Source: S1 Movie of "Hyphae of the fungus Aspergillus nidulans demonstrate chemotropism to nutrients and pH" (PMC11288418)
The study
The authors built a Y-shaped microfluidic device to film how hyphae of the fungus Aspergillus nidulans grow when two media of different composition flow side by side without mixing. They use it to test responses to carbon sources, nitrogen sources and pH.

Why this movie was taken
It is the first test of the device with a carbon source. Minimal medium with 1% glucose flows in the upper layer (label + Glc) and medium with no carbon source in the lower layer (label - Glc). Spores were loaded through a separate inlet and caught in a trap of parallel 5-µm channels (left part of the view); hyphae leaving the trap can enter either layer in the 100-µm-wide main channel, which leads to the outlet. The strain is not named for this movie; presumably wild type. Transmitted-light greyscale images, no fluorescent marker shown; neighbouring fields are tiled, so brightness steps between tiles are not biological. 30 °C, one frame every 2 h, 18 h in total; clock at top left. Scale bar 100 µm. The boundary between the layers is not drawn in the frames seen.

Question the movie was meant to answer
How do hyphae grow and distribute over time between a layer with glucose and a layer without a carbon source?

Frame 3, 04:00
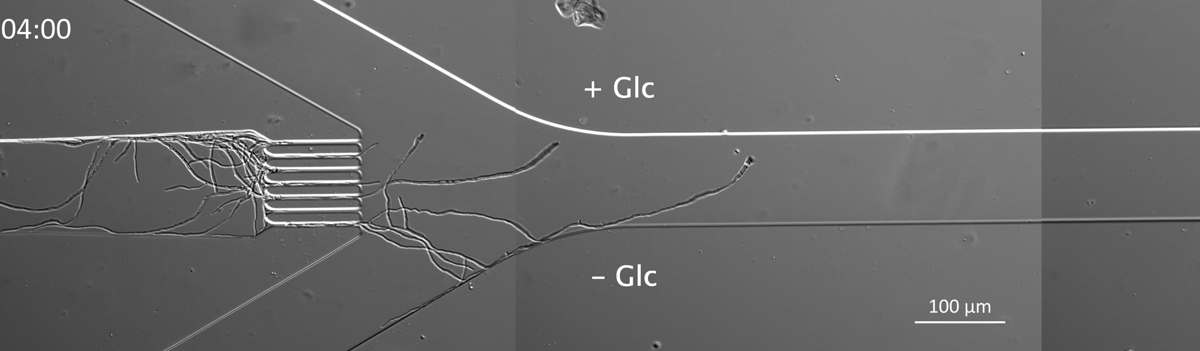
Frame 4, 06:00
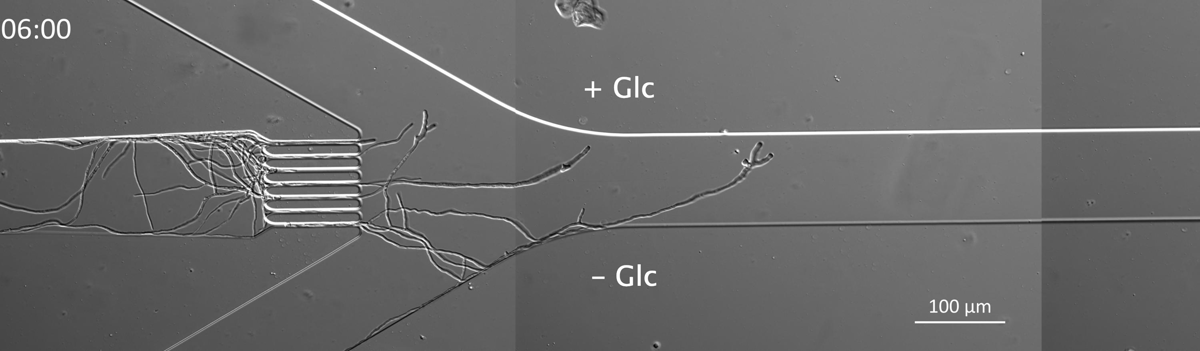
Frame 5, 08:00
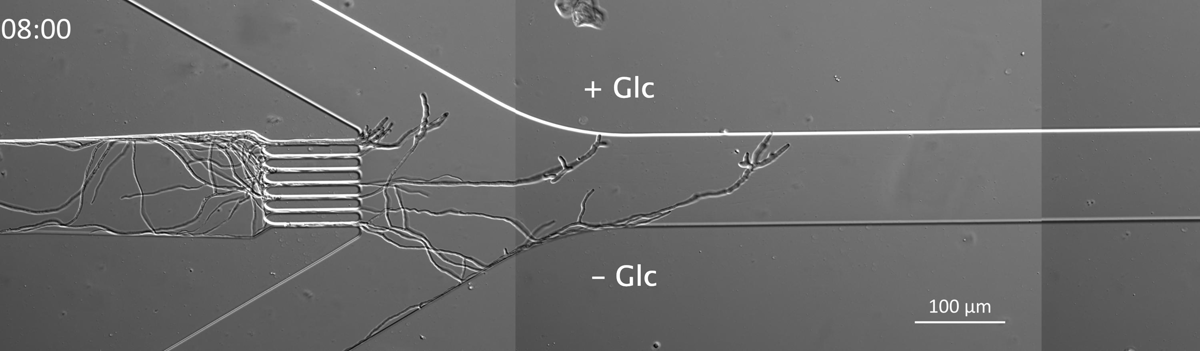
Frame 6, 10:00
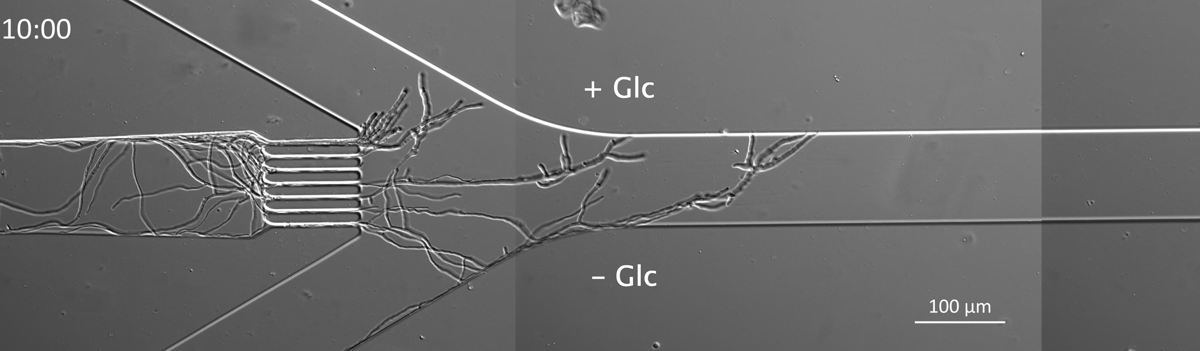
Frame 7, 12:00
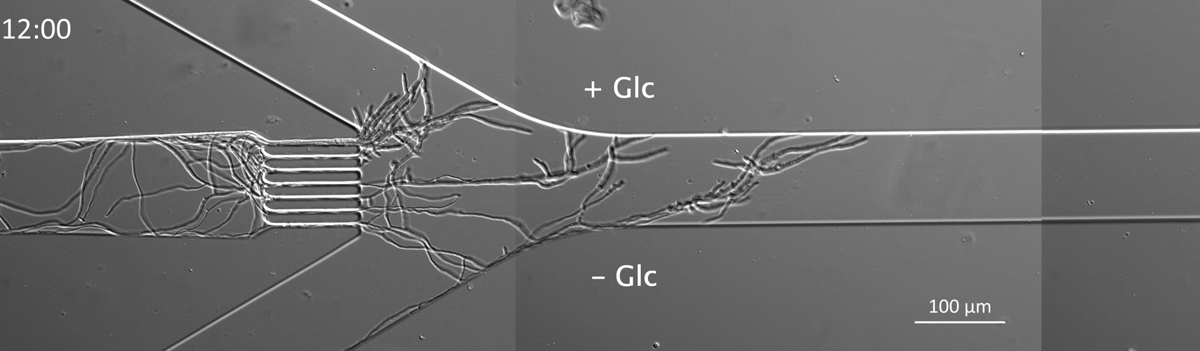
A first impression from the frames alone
Two-stage refeeding response: tips broaden and split first, fast extension comes about 8 h later. Seen: slender tips reaching the glucose layer become blunt at 04:00 and fork by 06:00, while the leader's front slows from about 60 to 20 µm per 2 h. Only from 14:00 does the front gain about 70, then 105, then 140 µm per 2 h. Better feeding alone would predict faster tips straight away. Known: extension rate and branching depend on how vesicle supply compares with apical capacity. Inference: local uptake first exceeds what one apex can absorb, and high speed needs a longer fed region behind the tip. A lasting starvation or cell-wall stress response that relaxes over hours is another reading.

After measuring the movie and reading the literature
Starved hyphae thicken and fork on reaching glucose
In one movie, thin carbon-starved fungal threads that grew into a glucose stream became thicker, and three of the six that could be followed forked and lengthened more slowly, before the front gradually sped up as it also does in hyphae that were not switched between foods.

Limits first. The cause cannot be tested here: there is no vesicle or uptake marker, no switch of uniform medium, and no unstarved hypha given the same glucose step. Frames are 2 h apart.

A thread of Aspergillus nidulans growing without sugar is thin and rarely branches. Six such tips could be followed into the glucose half of this channel. Three of six forked by 08:00, and four of six lengthened more slowly. The cleanest is the leader: 80 and 58 µm per 2 h, blunt at 04:00, forked at 06:00, best daughter 23-24 µm per 2 h. It is the only tip with a clear record on both sides of the border. Along it, in one frame, apparent width rises from about 4.5 to 6.5 µm, while unfed hyphae stay slender until 08:00; their later thickening is defocus. Two tips speak against a uniform response: one thickened without slowing, and one was still slender and unforked at 06:00.

The front then gains about 70, 105 and 140 µm per 2 h. This is a ramp starting around 08:00-10:00, and the leading tip is by then a later branch along a wall.

The other movies separate the two stages. In S5, with no carbon step described, fronts also rise, to about 135-150 µm per 2 h by eye, without a broad forked phase. Hyphae already in glucose in S2 start slow and end fast. Late speed is thus not evidence for a refeeding programme. In S2 one hypha crosses from glycerol into glycerol plus glucose: about 55-61 µm/h, a fork two to three hours later, one measurable daughter at about 30-40 µm/h, and no clear broadening. That suits a milder response to a milder step, but it is one hypha.

My reading, as inference: extra carbon first goes into wider and more numerous tips, and the front later speeds up as any establishing mycelium does. That volume growth holds while speed falls rests on halo-widened widths.

The source paper reports three-fold more branching and faster growth in glucose; Fig 1B shows the forked tips, and S1 Fig plots positions only from 8 h. I found no mention of slowing or widening in the text read. Nearest opened paper: A. niger under carbon starvation makes thin unbranched hyphae, with diameter tied to growth rate. What remains new is only the timing at re-entry to sugar. Films every few minutes with a glycerol control would decide it.

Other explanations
1. Uptake or vesicle supply exceeding one apex, then need for a longer fed region (first reader). FOR: fork and slowing near the border. AGAINST: late acceleration occurs without refeeding in S5; tip E did not slow; no vesicle marker. Full two-stage version about 20%; the first half alone is plausible and untested. A longer fed region could be one form of the ramp.
2. Starvation or wall-stress state relaxing over hours. FOR: weaker in S2, where hyphae had glycerol (1 hypha). AGAINST: branches born in glucose are also wide and at first slow. About 15%, may overlap with the main account.
3. Osmotic step. AGAINST: S2 adds the same glucose with little broadening (1 hypha). About 5%.
4. Contact with the wall. AGAINST: A and C broaden and fork before reaching the glucose-side wall; B reaches it at about the time it splits, so B is not independent of this rival. About 7% for stage one. The wall may help the late front.
5. Focus, tiling or drift artefact. AGAINST: within-frame comparison at 04:00-08:00. About 3%. Late widths are partly affected.
6. Change of leading tip. True from 12:00 onward; the leader's free daughter still rises 24, 32, 57 µm before then.

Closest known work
Nearest opened: PMC3527191 (passages). A. niger without carbon makes thin, about 1 µm, non-branching hyphae in place of 3 µm ones; it cites diameter as linearly correlated with specific growth rate in A. niger and A. oryzae, and a flow-chamber study of glucose depletion. Same: thin sparse starved against wide fed hyphae. Differs: the passages read cover carbon removal, not a starved tip entering glucose. Left as new: only the timing, a loss of tip speed with widening and forking at re-entry, clean in one tip.
PMC11288418 (source, opened): same movie; more branching and growth in glucose, slowing not mentioned.
PMC12069525 (passages): subapical cells support extension in Trichoderma reesei; says A. niger and P. chrysogenum tip cells sustain themselves.
PMC5519613 (search opening only): surviving A. niger apical compartments keep their rate after dissection, which weighs against a strict need for a long fed region.
PMC8092280 (search opening only): shape plasticity against velocity in narrow channels; no nutrient step.
PMC4364911 (search opening only): transport model of extension.
Searches matched titles and abstracts of open papers only; older physiology papers on shift-up may exist outside.

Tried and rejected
Automatic front finder: worked for the leader to 08:00, then jumped to walls and tile seams; in S5 it matched by-eye fronts only in part. Red tracking marks in S5 and S2 do not mark every front tip. Outer-span widths after 12:00 are inflated by defocus and crossing hyphae (13 µm readings); replaced by bright-to-dark separation with unfed controls. S2 widths did not clearly rise after the border (2.7 to 2.4-3.6 µm), which goes against broadening as a general response to glucose. S3 tips mostly move away from the nitrogen layer, so not a refeeding test. S6 was viewed only as a contact sheet.

